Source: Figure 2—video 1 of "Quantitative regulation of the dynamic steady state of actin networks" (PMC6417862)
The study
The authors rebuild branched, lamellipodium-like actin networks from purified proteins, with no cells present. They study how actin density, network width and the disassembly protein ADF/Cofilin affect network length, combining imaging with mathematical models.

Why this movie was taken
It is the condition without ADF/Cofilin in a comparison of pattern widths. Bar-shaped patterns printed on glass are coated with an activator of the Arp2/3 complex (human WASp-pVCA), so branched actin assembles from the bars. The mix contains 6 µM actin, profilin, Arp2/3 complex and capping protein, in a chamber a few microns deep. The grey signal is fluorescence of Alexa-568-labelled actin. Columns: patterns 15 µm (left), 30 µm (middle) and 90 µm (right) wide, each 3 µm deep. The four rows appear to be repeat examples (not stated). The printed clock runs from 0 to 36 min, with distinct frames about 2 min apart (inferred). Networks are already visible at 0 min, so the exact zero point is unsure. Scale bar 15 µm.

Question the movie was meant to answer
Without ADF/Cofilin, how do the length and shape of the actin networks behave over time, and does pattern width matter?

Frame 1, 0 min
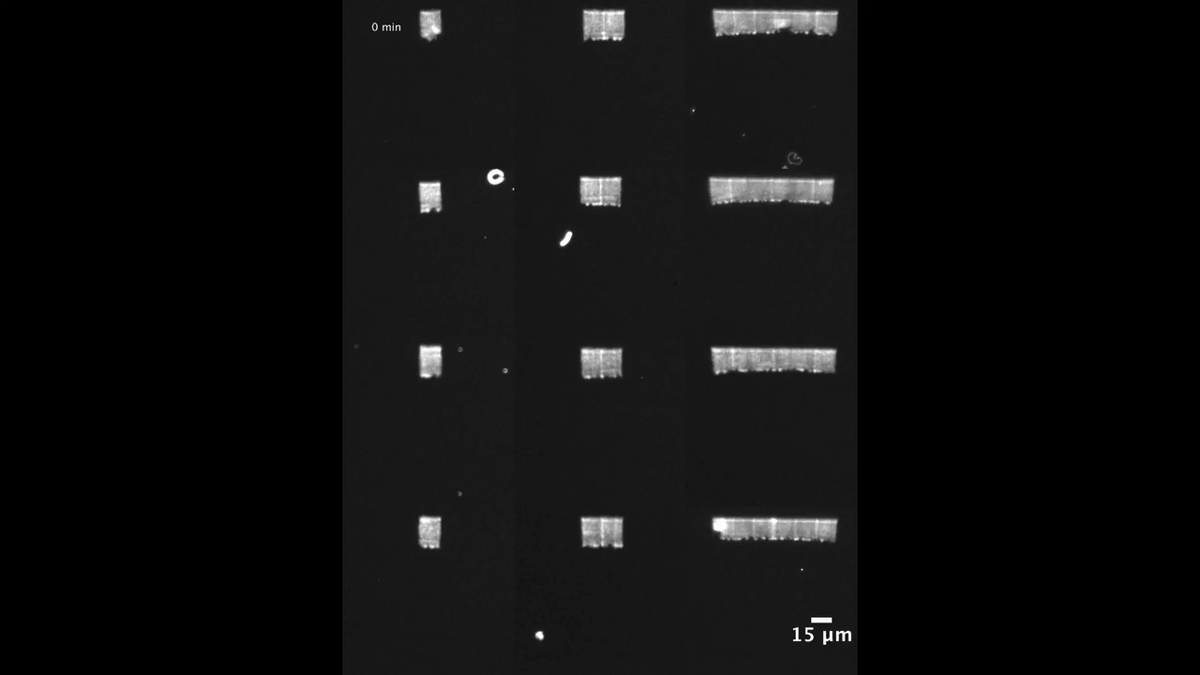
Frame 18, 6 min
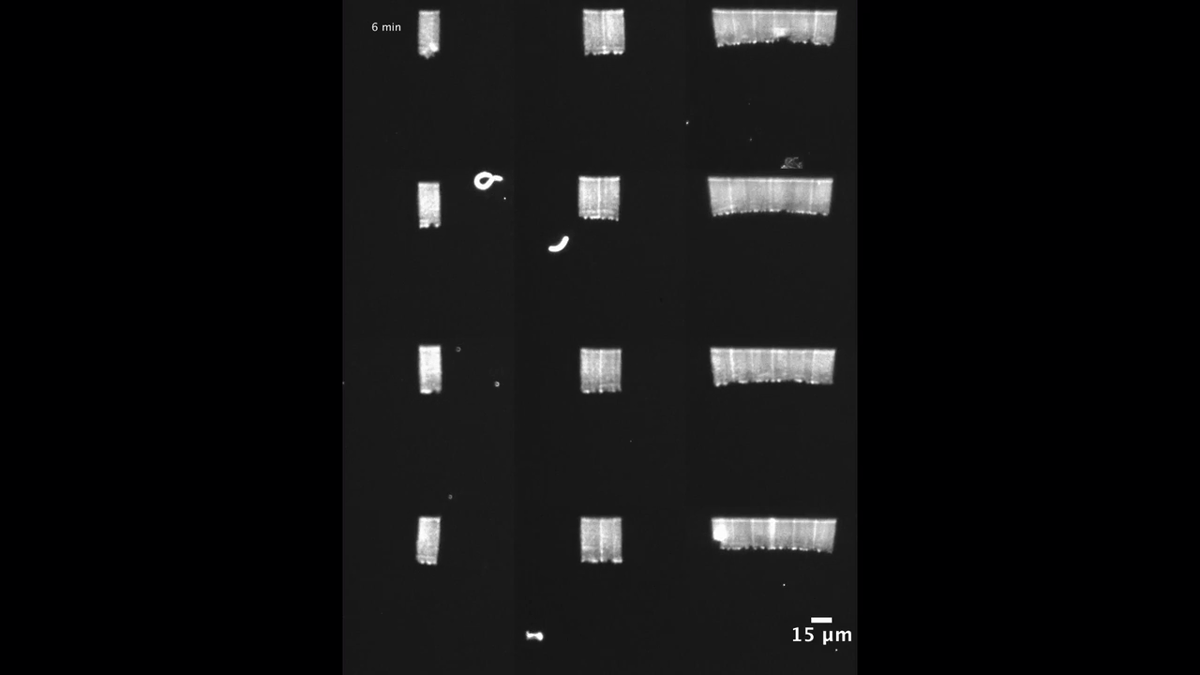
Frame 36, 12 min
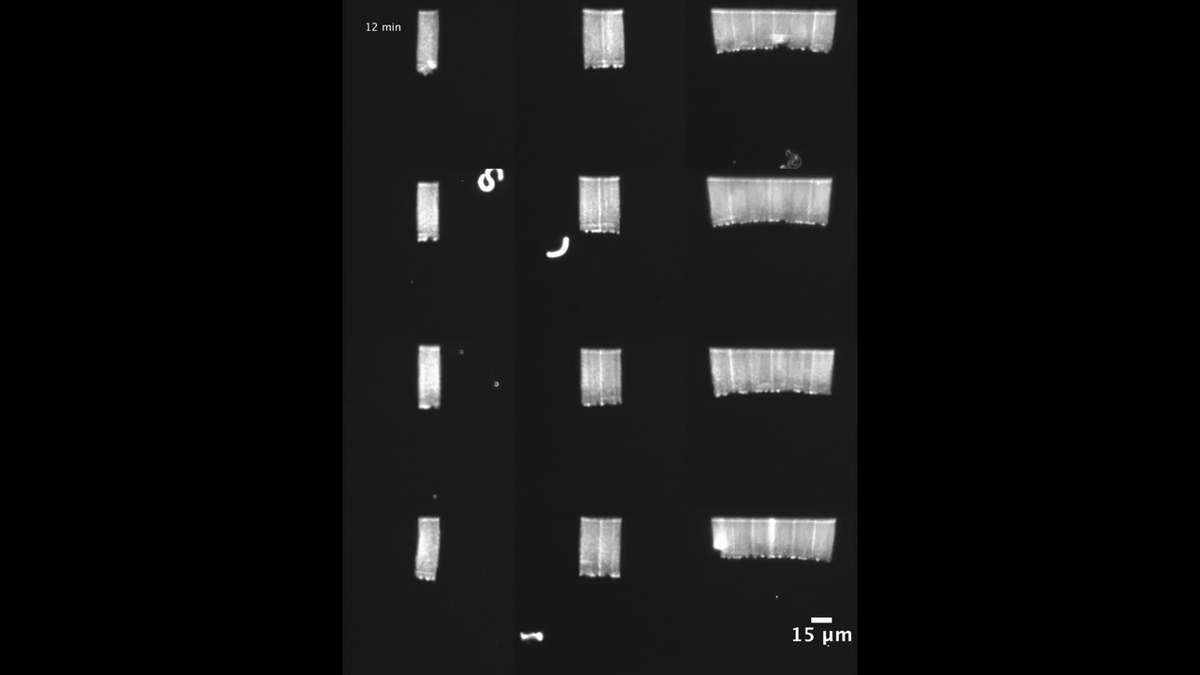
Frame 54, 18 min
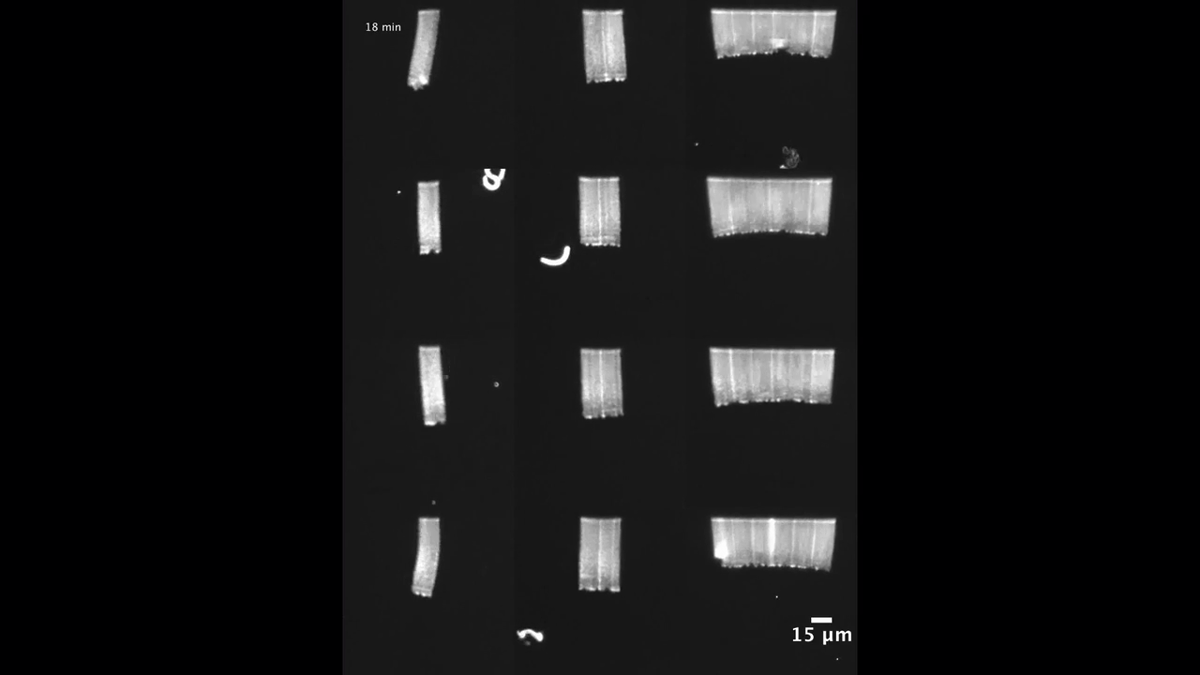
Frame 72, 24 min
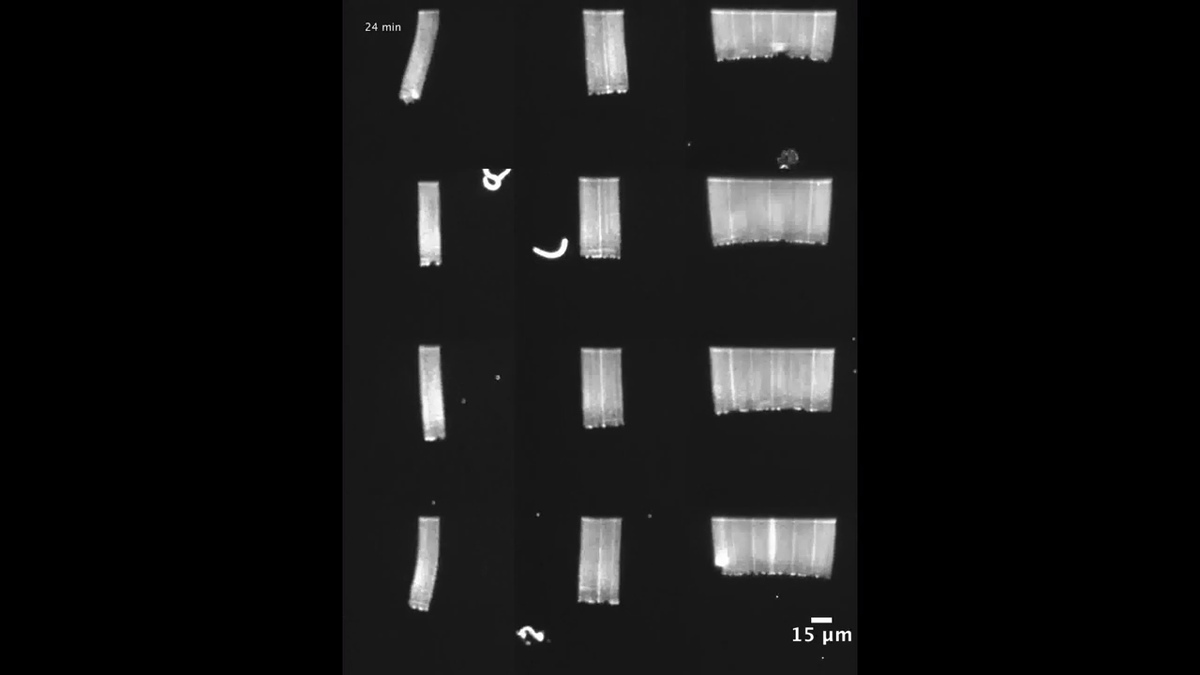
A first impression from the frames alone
The slow wide network stays dense while it slows, which looks more like mechanical load than monomer shortage. Seen: the top 90 µm network falls from about 6.6 to 1.5 µm per 6 min (earlier measurements), yet its new mesh stays as bright as before and its free edge survives. Almost all other networks slow slightly while their new mesh gets dimmer. Known: reconstituted branched networks growing against force slow down and become denser. Inference: two kinds of slowing may coexist in one movie, supply-like (slower and dimmer) in most networks and load-like (slower, not dimmer) here. Drag or adhesion to the glass or ceiling would rise with contact length and could explain the progressive slowing. Poor monomer supply alone should also lower the density.

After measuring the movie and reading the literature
One actin network brakes without thinning; cause unresolved
In this cell-free movie, 1 of 12 actin networks (1 of 4 that are 90 µm wide) slows to about a third of its early speed while its newly built mesh stays equally bright, whereas the other 11 build steadily dimmer mesh; the movie cannot say whether a mechanical brake or poor local supply is responsible.

Branched actin networks grow away from activator-coated bars; without cofilin they should lengthen steadily, wider ones more slowly because they drain nearby monomers (PMC5608943). One network of twelve, one of four that are 90 µm wide, does something else. It gains 7.2, 5.0, 3.6, 2.6, 2.1 and 1.9 µm in successive 6 min windows, while its siblings still gain 6.0-6.7 µm at the end. A defect keeps its distance from the free edge and all parts of the width slow together, so mesh really is added more slowly at the bar.

The cause could not be tested: no force, free actin, chamber height or cutting data exist here. What is seen is limited to speed and brightness. With shared display steps removed, new mesh in this network is steady (1.03), while it dims in the other eleven: 0.78-0.85 at 90 µm, 0.66-0.77 at 30 µm, 0.67-0.73 at 15 µm. The final frame alone gives the same picture for the wide and middle networks.

Several results count against "load". At equal length the slow network is only about 7% brighter than its 90 µm siblings, and 30 µm networks dim just 1-5% over the same growth; dimming may follow how much mesh was laid. The paper's own cofilin data include nearly flat density profiles in long 90 µm networks. Under measured loads, density rises and flux falls to about half at stall; here flux falls to 31% with almost no brightening. A drag common to all networks is excluded, since siblings of equal length grow several times faster. And the premise that scarce monomer must thin the mesh is unproven.

Plain self-depletion also fits badly: this network consumes far less actin late than its siblings, so its depletion zone should relax (inference). A loose actin tangle in its tile gained signal through the first 22 min, when the bar slowed most, but then plateaued and is cut by the tile edge. An outside drain on supply therefore remains as likely as contact with glass or ceiling.

The source paper shows averages and one example per width, and says growth rate does not depend on length; I found no report of this behaviour. In two other movies, two of two cofilin-free controls slow and dim, and none of three measurable cofilin networks stalls. The deciding test is cutting the old mesh free: drag predicts faster growth at once, supply predicts little change.

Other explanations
1. Monomer shortage imposed from outside (unseen neighbouring bars, poor chamber region), about 40%. For: in this assay depletion is modelled to reach 12% of bulk near 90 µm bars and close bars slow each other; the tangle plateaus late while objects in other tiles mostly keep growing. Against: the tangle gained signal through the steepest slowing, but it is clipped by the tile edge and changes shape, so it is weak evidence either way. The claim that low supply must lower density is unproven: with unchanged nucleation and capping, slower elongation could leave density unchanged (inference).
2. Self-made monomer depletion alone, below 10%: equal-width siblings deposit about three times more actin late yet grow faster.
3. Dimming follows the amount of mesh laid (for example gradual activator loss), so the slow network has not yet dimmed. Accounts for most of the density contrast, not for the slowing; about 50% for the density half.
4. Different activator density, architecture or stronger tethering, about 15%. Starting brightness is ordinary.
5. Display steps, bleaching, repeated frames: rejected as the main cause. Per-tile contrast differences cannot be excluded, so within-network trends carry the claim.

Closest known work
PMC5608943 (opened) is nearest: same laboratory and assay; wider and denser networks grow slower, explained by local monomer depletion, wall friction argued to be weak. Left as new: one network that slows to a third at steady brightness, which the passages read do not show; its cause is not established.
PMC9328761 (opened): load slows networks and raises density. Same: slowing without thinning. Differs: applied force, density truly rises, flux falls to about half.
PMC10152149 (opened passages): growth stops when monomers run out in closed microwells; differs in global limit and beads.
PMC8429771 (opened passages): more activator tethering lowers nucleation and speed; bears on rival 4.
PMC7148320, PMC5691053 (abstract openings only): growth-depletion feedback in dense networks; magnetic forces slowing assembly.

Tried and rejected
Display-wide brightness steps: found by following old mesh and divided out. Compaction or loss at the free edge, and pinning at the defect: rejected. Background as a free-monomer reading: useless, flat at 23-24. Square-root growth: fits worse. Tangle as a free-actin gauge: ambiguous. Equal-length comparison: shrinks the contrast to about 7%, and one 30 µm network (row 4) dims only about 1% between 26 and 40 µm. Flat density profiles in the paper's cofilin data weaken the distinctiveness. Second case in other movies: none.

